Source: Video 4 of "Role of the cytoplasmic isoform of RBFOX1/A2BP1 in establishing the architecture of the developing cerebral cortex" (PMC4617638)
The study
The authors use in utero electroporation to knock down Rbfox1-iso2, a brain-specific cytoplasmic isoform of the RNA-binding protein Rbfox1, in embryonic ICR mouse cortex, and test what it does in newly generated excitatory neurons.

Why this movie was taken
It is the knockdown half of a pair filmed in the cortical plate; Video 3 is the control with empty vector. Progenitors in the ventricular zone were electroporated at E14.5 with pCAG-EGFP plus the RNAi vector pSuper-mRbfox1-iso2. Coronal cortical slices were prepared at E16.5 and imaged live by confocal microscopy. Green is EGFP, which fills electroporated cells and their progeny and shows their shape; it does not report Rbfox1 level, and knockdown may vary between cells. Single panel, with a white arrowhead drawn on it that the text does not explain. Frame interval, total duration, scale and slice orientation are not given for this file.

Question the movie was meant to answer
How do Rbfox1-iso2 knockdown neurons in the cortical plate move, and what shape do they have, over time?

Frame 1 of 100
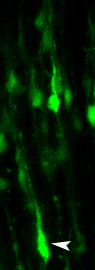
Newborn excitatory neurons are crossing the cortical plate, and their bipolar shape suggests they are still in, or equipped for, radial locomotion. These cells normally climb radial glial fibres: a leading process extends toward the pia, the centrosome and a cytoplasmic swelling advance into it, and microtubule motors and actomyosin then bring the nucleus forward, so the soma moves in jumps while the rear retracts. The slice was prepared two days after electroporation, when many cells born around E14.5 would be in transit.

EGFP fills the cells and shows their form, but not how much Rbfox1-iso2 each has lost. Because this isoform is cytoplasmic, it probably acts on mRNA stability or translation, and the experiment asks whether losing it disturbs extension of the leading process, movement of the nucleus, or both.

The arrowed neuron has a spindle-shaped soma tapering into one long, thick leading process, as expected of a locomoting cell. A bright neuron ahead of it has a rounder soma, a slender, slightly bent leading process and a faint trailing process. Most processes run parallel, consistent with a shared radial scaffold, and their common direction suggests where the pia lies. One frame cannot distinguish a moving cell from a paused or stalled one.

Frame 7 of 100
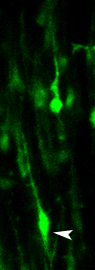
The arrowed neuron completes what looks like one step of locomotion, so knockdown conditions have not abolished movement in this cell, whatever its remaining Rbfox1-iso2. Its soma first pushes a tapered shoulder into the base of the leading process while its widest part stays behind. The cell body then becomes a more even cylinder, and by frame 7 the widest part lies forward with a narrow tail behind it. This fits cytoplasm entering the process before the nucleus follows, probably through microtubule pulling and actomyosin contraction at the rear, although EGFP does not show the nucleus or motors directly. The soma advances by most of its own length while its neighbours hold position, so slice drift cannot explain the step.

The bright neuron ahead makes no net progress. Its soma rounds up, and a distinct swelling forms in the leading process, separated from the soma by a thin neck. That could be preparation for a step, or a nucleus failing to follow its swelling; later frames must decide.

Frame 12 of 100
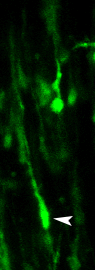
The arrowed neuron now mainly gathers in its rear, and its soma advances only a fraction of its length, much less than in the previous step. The soma first holds its place. The tapered tail behind it then shortens and thins until the cell body ends bluntly, with only faint signal behind, while the base of the leading process thickens. The cell is therefore probably finishing one step and loading cytoplasm forward for the next. In other migrating neurons, actomyosin contraction behind the nucleus drives such rear withdrawal, but some of the tail may simply have left the focal plane.

The bright neuron ahead still makes no progress. Its soma stays round, and the swelling persists beyond a narrow neck, while the near part of its leading process becomes thicker and more kinked. The longer the soma fails to follow, the more this suggests stalled nuclear movement, though an ordinary pause remains possible. The contrast between the two cells could reflect different degrees of knockdown, which EGFP cannot reveal.

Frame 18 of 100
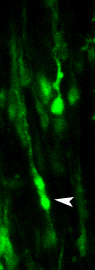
The arrowed neuron begins another step in two strokes, supporting the earlier guess that it was loading cytoplasm forward. A distinct swelling forms in the leading process, roughly a soma length ahead, and then largely holds its place while the rear cell body draws closer. The connecting neck thickens and the rear lobe becomes compact, leaving two joined lobes by frame 18. The rear advances in two small jumps separated by slower creep. The swelling probably holds the centrosome, with the nucleus, perhaps in the rear lobe, being drawn toward it, but EGFP marks neither. A thin trailing process now shows behind the soma, so the earlier tail probably thinned into it rather than withdrawing completely.

The bright neuron ahead still does not advance. Its soma becomes larger and more oval and its first swelling shrinks, but a second swelling grows at the kink farther along the leading process. Its cytoplasm is therefore probably being shared out in both directions, some back to the soma and some to the more distal knob, although a focal shift could contribute. Swelling formation alone does not guarantee a step.

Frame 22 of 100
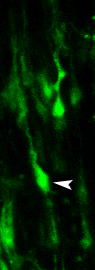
The arrowed neuron completes the step it had prepared: the rear lobe rejoins the swelling ahead. The neck between the lobes first fills in, then the cell body abruptly becomes one broad spindle centred about where the swelling had been, with a tapered rear. Through frame 22 it hardly moves. This fast merger followed by a pause supports the idea that the swelling was an anchored forward station and the nucleus was pulled or squeezed up to it, although EGFP does not show the nucleus itself. Swelling formation and soma following therefore remain coupled in this cell.

The thread behind it now runs down to a dim soma, so what I called its trailing process may be, at least in part, the leading process of a following neuron.

The bright neuron ahead still makes no net advance. Its soma becomes a teardrop tapering into the leading process, while small varicosities persist along that kinked process. It may be pushing cytoplasm forward again, but its soma has not followed.

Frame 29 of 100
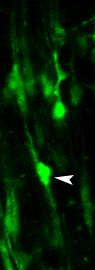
The arrowed neuron makes one short advance and then pauses while its cell body is reshaped. Its soma moves forward a fraction of its length by frame 24, then barely shifts. The spindle becomes a wedge, with its bulk in a blunt front shoulder and a pointed rear. The nucleus has perhaps packed against the narrow base of the leading process while contraction squeezed the rear, but EGFP shows neither. The thread behind joins the soma more clearly, so at least its near part is probably a true trailing process.

Two neighbours deeper in the plate also advance. One first has a round soma well behind a swelling, then draws the two into a single elongated spindle; the other's soma creeps forward. Swelling-then-soma movement therefore is not peculiar to the arrowed cell.

The bright neuron ahead stays in place. Its soma rounds again, and the kink in its leading process keeps an angular swelling, possibly a short side branch. With other cells moving, the stall looks specific to this neuron, though its cause is unknown.

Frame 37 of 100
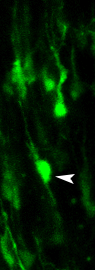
The arrowed neuron stays in the pause between steps, and its soma hardly advances. Its wedge-shaped cell body relaxes into a fuller oval by frame 37, while the base of the leading process broadens just ahead of it and the more distal part looks thinner. Cytoplasm is probably being loaded forward again, though no separate swelling has formed. A short side twig appears on the trailing process near the soma around frames 32–34 and is gone by frame 36, probably a brief protrusion, although a crossing neighbour's process could look similar.

A deeper neighbour meanwhile climbs by roughly a soma length, so the slice still supports migration and the arrowed cell's pause is its own.

The bright neuron ahead remains stalled but is remodelling its leading process. The angular spur at the kink is drawn in, leaving an in-line, spindle-shaped swelling, and the base thickens into a cone. The spur was therefore probably a transient protrusion rather than a stable branch, and the stall reflects a soma that does not follow, not an inactive cell.

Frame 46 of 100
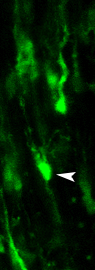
The arrowed neuron reorganises its front instead of taking another step: its single leading process gives way to several branches while the soma stays in place. By frames 39–41 the thickened process base bears a short fork at its far end. A thin side process then appears near the front of the soma around frame 43, and by frame 46 the base has split into prongs with fine, crooked twigs, while the distal shaft is fainter and beaded. The frame 37 broadening thus preceded branching, rather than the swelling-led step I expected. Competing branches probably divide cytoskeletal traction and weaken the forward pull on the nucleus. Knockdown could promote this, but premature dendrite formation is also possible, and a crossing neighbour's twigs may contribute.

The bright neuron ahead advances only slightly. Its near process becomes thicker and smoother, and one arm of its distal fork fades while the other remains prominent, as if one route were being favoured.

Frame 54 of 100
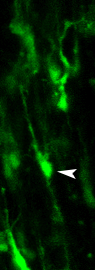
The arrowed neuron resolves its branched front into one dominant leading process, so the branching at frame 46 was a reversible episode rather than lasting dendrite formation. Its crooked side twig disappears over frames 47–50, leaving a thin, straight branch beside the main process through about frame 53. By frame 54 the main process is thick and continuous well ahead of the soma, with only a short stump beside it. Microtubules and cytoplasm are probably being concentrated in the winning branch, though focus may contribute to its brightening. The soma barely advances, so restoring one process has not yet produced a step.

The bright neuron ahead still does not move its soma. Its process bends sideways at the far end and extends a thin lateral arm, while the near part becomes thinner and knotted. It is exploring without pulling its soma forward.

A deeper neuron also develops a side branch on its leading process by frame 53. Branching therefore is not unique to the arrowed cell, but attributing it to knockdown requires the control.

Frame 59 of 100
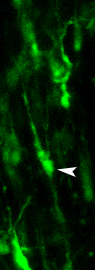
The arrowed neuron stays paused: its restored leading process remains thick, but the soma shows almost no net advance. A curled twig at the front of the soma appears in frame 55 and is gone by 56, while a faint thread persists beside the main process. Cytoplasm is probably still gathering at the process base, without enough forward traction or rear contraction to move the nucleus.

A dim neuron beside the bright stalled one climbs past its kink, its soma becoming compact by frames 57–59. The stalled soma becomes slightly smaller but does not follow its tortuous process. One cell therefore passes where another is held, so the local tissue still permits migration and the stall belongs to the bright neuron itself.

The deeper branched neuron lengthens its side branch markedly from frame 56 while its original branch shortens, and its fork hardly moves forward. It may be switching its dominant leading branch, although focus could contribute.

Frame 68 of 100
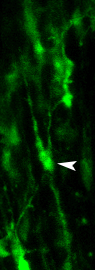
The arrowed neuron remains in its long pause with a divided front. Its soma creeps only slightly forward, while the thin thread beside the main leading process strengthens and by frames 67–68 merges broadly with the front shoulder of the soma. It is therefore probably a second branch, so my frame 54 reading of one winning process was premature. Two active branches could again split the forward pull on the nucleus. The trailing process also becomes more continuous, though focus may contribute.

The stalled neuron ahead still does not advance, but it puts out a small spur from its soma around frames 61–63. From frame 65, a thin link joins that spot to the thread. Either the arrowed cell's branch has bent onto this soma, or the thread partly belongs to the stalled cell as a rearward process; EGFP fills both and cannot separate them.

The deeper neuron keeps its side branch, with a fine extension beyond its tip and a lateral twig near its soma, yet its soma makes no advance. Protrusion continues in all three cells without effective nuclear movement, but linking this to knockdown needs the control.

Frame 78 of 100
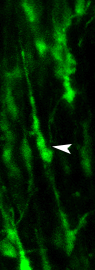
The arrowed neuron abandons its divided front and reloads its main leading process, apparently preparing another step. The second branch thins where it joins the soma and has almost lost contact by frame 78, while the main process reaches further toward the pia. A swelling in its base becomes distinct from the rounding rear lobe. Cytoplasm and traction are probably now focused along one route, but the soma gains only a fraction of its length, so the nucleus has probably not yet followed. A short twig opposite the lost branch shows the front is not fully settled. The remaining thread still reaches toward the stalled neuron; its ownership is unresolved. The stalled soma itself begins a slow creep, gaining about a third of its length from around frame 70, more than the small drift of the tissue explains.

Two other neurons climb. A dim spindle-shaped cell travels well over a soma length to draw level with the arrowed cell. Another, whose leading process lines up with the arrowed cell's trailing process, brings its soma up to just behind a new side branch, strengthening the frame 22 correction. Branching therefore does not itself prevent the soma from advancing.

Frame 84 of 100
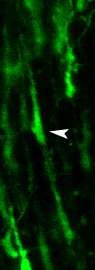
The arrowed neuron ends its long pause with a step, confirming that it was reloading one route at frame 78. Over frames 78–80 its rear lobe elongates into the swelling ahead. The rear then pulls forward by roughly half a soma length through frame 84, leaving one tapered body and a ragged, beaded trailing process. The nucleus has probably been drawn forward with rear contraction, though EGFP shows neither. The second branch fades to traces, and a small spur beside the rear lobe stays put as the soma leaves it, probably that branch's old base. The twig opposite broadens briefly, then merges into the soma's shoulder.

The following neuron draws in its side branch by frames 83–84 as its soma advances modestly into the fork and becomes a simple spindle. In both cells, losing a branch accompanies advance, fitting the idea that divided fronts weaken traction, without proving cause.

The dim neighbour passes the arrowed cell, while the stalled neuron continues its slow creep and keeps its knotted process.

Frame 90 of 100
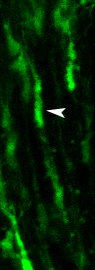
The arrowed neuron finishes its step by drawing in its rear, then loads cytoplasm forward again without a long pause. Over frames 84–87 its tapered tail shortens into a blunt end while the brightest part of the soma hardly moves, as expected of contraction behind a nucleus already delivered forward. The rear then holds until frame 90, while the leading process thickens and a small swelling brightens ahead, stretching the cell body into a cylinder. The shoulder bump left by the opposite twig flattens into the soma by about frame 89, while the lost branch's old base stays behind beside the trailing process. The return of the two-stroke cycle argues against a permanent motor defect. Front branching may have prolonged the long pause but did not start it, because the soma had already slowed by frame 24, when its leading process was still single.

The following neuron climbs by roughly a soma length, fastest from frame 87, and trails a thin process. The dim neighbour also moves on past the arrowed cell.

The bright deep neuron loses its fine side twig and most of its long side branch by frames 87–88 without its soma advancing, so branch loss alone does not release movement. The stalled neuron keeps creeping and slims, still without a discrete step.

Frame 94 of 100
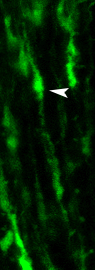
The arrowed neuron takes a complete, fast step, confirming that the swelling seen at frame 90 was loading for it. By frame 91 the swelling is compact and bright while the rear has not moved. The rear then jumps forward between frames 91 and 92, forming a short, thick lobe behind the swelling. It tapers and merges over frames 93–94, leaving one teardrop-shaped body where the swelling had been. The swelling hardly shifts, so it again looks like an anchored forward station, with the nucleus probably pulled and squeezed up to it; EGFP shows neither nucleus nor motors. A thin trailing process is left behind. Two steps in close succession after the long pause show that this knockdown cell can still couple swelling and soma.

The dim neighbour draws in its long tail, and the following neuron creeps forward. The stalled neuron extends a side twig from near its soma in frames 91–93, largely lost by 94. Its slow creep continues: since about frame 70 it adds up to roughly a soma length, well beyond the drift of the tissue, although no single jump delivers it. This cell is therefore now gliding slowly rather than held in place.

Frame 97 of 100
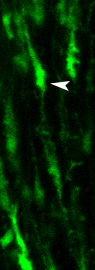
The arrowed neuron reloads its front soon after its step. Its soma creeps forward only a fraction of its length while the base of the leading process thickens and brightens, and the teardrop body lengthens into a spindle with a fuller front shoulder by frames 96–97. Cytoplasm is probably moving forward again along a single route, with the thin trailing process left behind.

The following neuron shifts most of its soma forward, fastest between frames 95 and 96, while its blunt rear becomes a taper. This fits contents moving ahead before the tail withdraws. Small twigs mark its front, so minor branching does not block the shift. A dim neuron deeper in the plate also climbs and becomes compact.

The stalled neuron now makes its clearest advance: its rear thins and draws in as the bright mass concentrates farther forward, although short side twigs remain. Deeper cells hold position, arguing against slice drift. Its stall therefore now looks more like severe slowing than permanent arrest, with knockdown's contribution unproven.

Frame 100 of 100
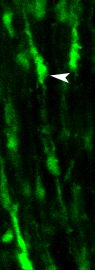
The arrowed neuron ends the movie partway through another step. Its bulk gathers into a bulging front shoulder by frame 99, then moves forward as the blunt rear narrows to a taper by frame 100. The nucleus has perhaps shifted ahead of rear contraction, as in earlier steps, though EGFP shows neither.

The following neuron completes the step it began: its long tapered rear empties over frames 97–99, leaving a compact oval soma with a thin trailing process. Two fine arms lie ahead of it, so a forked front does not prevent the soma from catching up.

The bright neuron ahead keeps advancing, fastest between frames 97 and 98 as its rear draws in to a blunt end, while short side twigs come and go. This supports severe slowing rather than permanent arrest.

Overall, these knockdown neurons can still step, but with long pauses, unstable branches and very uneven progress. Whether losing Rbfox1-iso2 causes this needs the control movie.

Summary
Newborn excitatory neurons climb toward the pia by extending a leading process, loading cytoplasm into it, then bringing the soma forward and withdrawing the rear. The nucleus is probably pulled by microtubule motors and squeezed by actomyosin, although EGFP shows neither. The arrowed knockdown neuron stepped repeatedly over frames 1–22, its soma catching up with a swelling that stayed nearly fixed. It then gained less than one soma length through a long pause, frames 24–78. Its leading process was still single when the pause began, divided from about frame 38, partly simplified (frame 54) and divided again (frame 68). Once the second branch withdrew, stepping resumed, with advances at frames 78–88, 91–94 and 97–100. It covered roughly seven soma lengths in all, over four fifths of it in the two active periods. The bright neuron ahead, with a kinked, forked process, made almost no progress until about frame 70, then crept forward by roughly a soma length, and advanced fastest from about frame 95. A bright deep neuron stayed nearly stationary from frame 54, while dimmer neighbours passed stalled cells, so the slice still supported migration. The tissue itself drifted toward the pia by about half a soma length after frame 30, too little to explain the steps.

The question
Rbfox1-iso2 knockdown neurons move intermittently and unequally: the arrowed cell alternates swelling-led steps (frames 18–22, 91–94) with a long pause (frames 24–78), and the neuron ahead stalls until about frame 70. Most keep a bipolar shape, but the brightest cells show swollen, kinked or branched leading processes (frames 22, 46, 54, 68), and at least some of these changes are reversible. Migration is therefore slowed and interrupted, not abolished.

The control movie from the same study, also 100 frames, points the same way. Its arrowed neuron travels about 1.5 times as far, and its longest stretch with less than about one soma length of gain lasts about 20 frames, against about 54 here. It keeps a thick, unbranched leading process while it moves. Yet other control neurons deep in the field also stay nearly still for many frames, so a stationary cell is not by itself a sign of knockdown. Knockdown of the nuclear isoform, Rbfox1-iso1, likewise delayed swelling formation and nucleokinesis and gave "stepwise" migration (PMC4969621). One arrowed cell per movie cannot establish cause: remaining Rbfox1-iso2 is unknown, the authors chose which cells to mark, and missing time and distance scales prevent speed measurement and leave the comparison dependent on both movies sharing them.

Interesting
1. Front branching and advance often alternate, but branching did not start the long pause. The arrowed cell slowed by frame 24, branched from about frame 38, and stepped after simplifying (frames 78–84). Divided traction may prolong a stall rather than cause it. Confidence is low, because the following neuron advanced despite side branches and the bright deep neuron lost its branches around frames 87–88 without moving. Test by scoring branches and soma speed in control, knockdown and RNAi-resistant rescue cells, or by inducing branches locally.

2. The leading-process swelling behaves like an anchored station, holding still while the soma joins it (frames 18–22, 91–94). In other locomoting neurons this dilation contains the centrosome and Golgi and is then replaced by the nucleus (PMC5532600). I am confident of the motion here, less so of its contents. Test with centrosome, nuclear and adhesion markers, and by perturbing dynein or myosin II.

3. The stalled neuron restarts gradually, creeping from about frame 70 and speeding up at the end as its cell body slims and its tortuous process becomes thicker and straighter (frames 54, 84, 100). It glides without the clear swelling-led jumps of the arrowed cell. It may have recovered contact with a radial glial fibre. Confidence is low, since focus and an overlapping dim neighbour could contribute to the change in shape. Test with labelled glia, three-dimensional imaging and a reporter of knockdown in each cell.

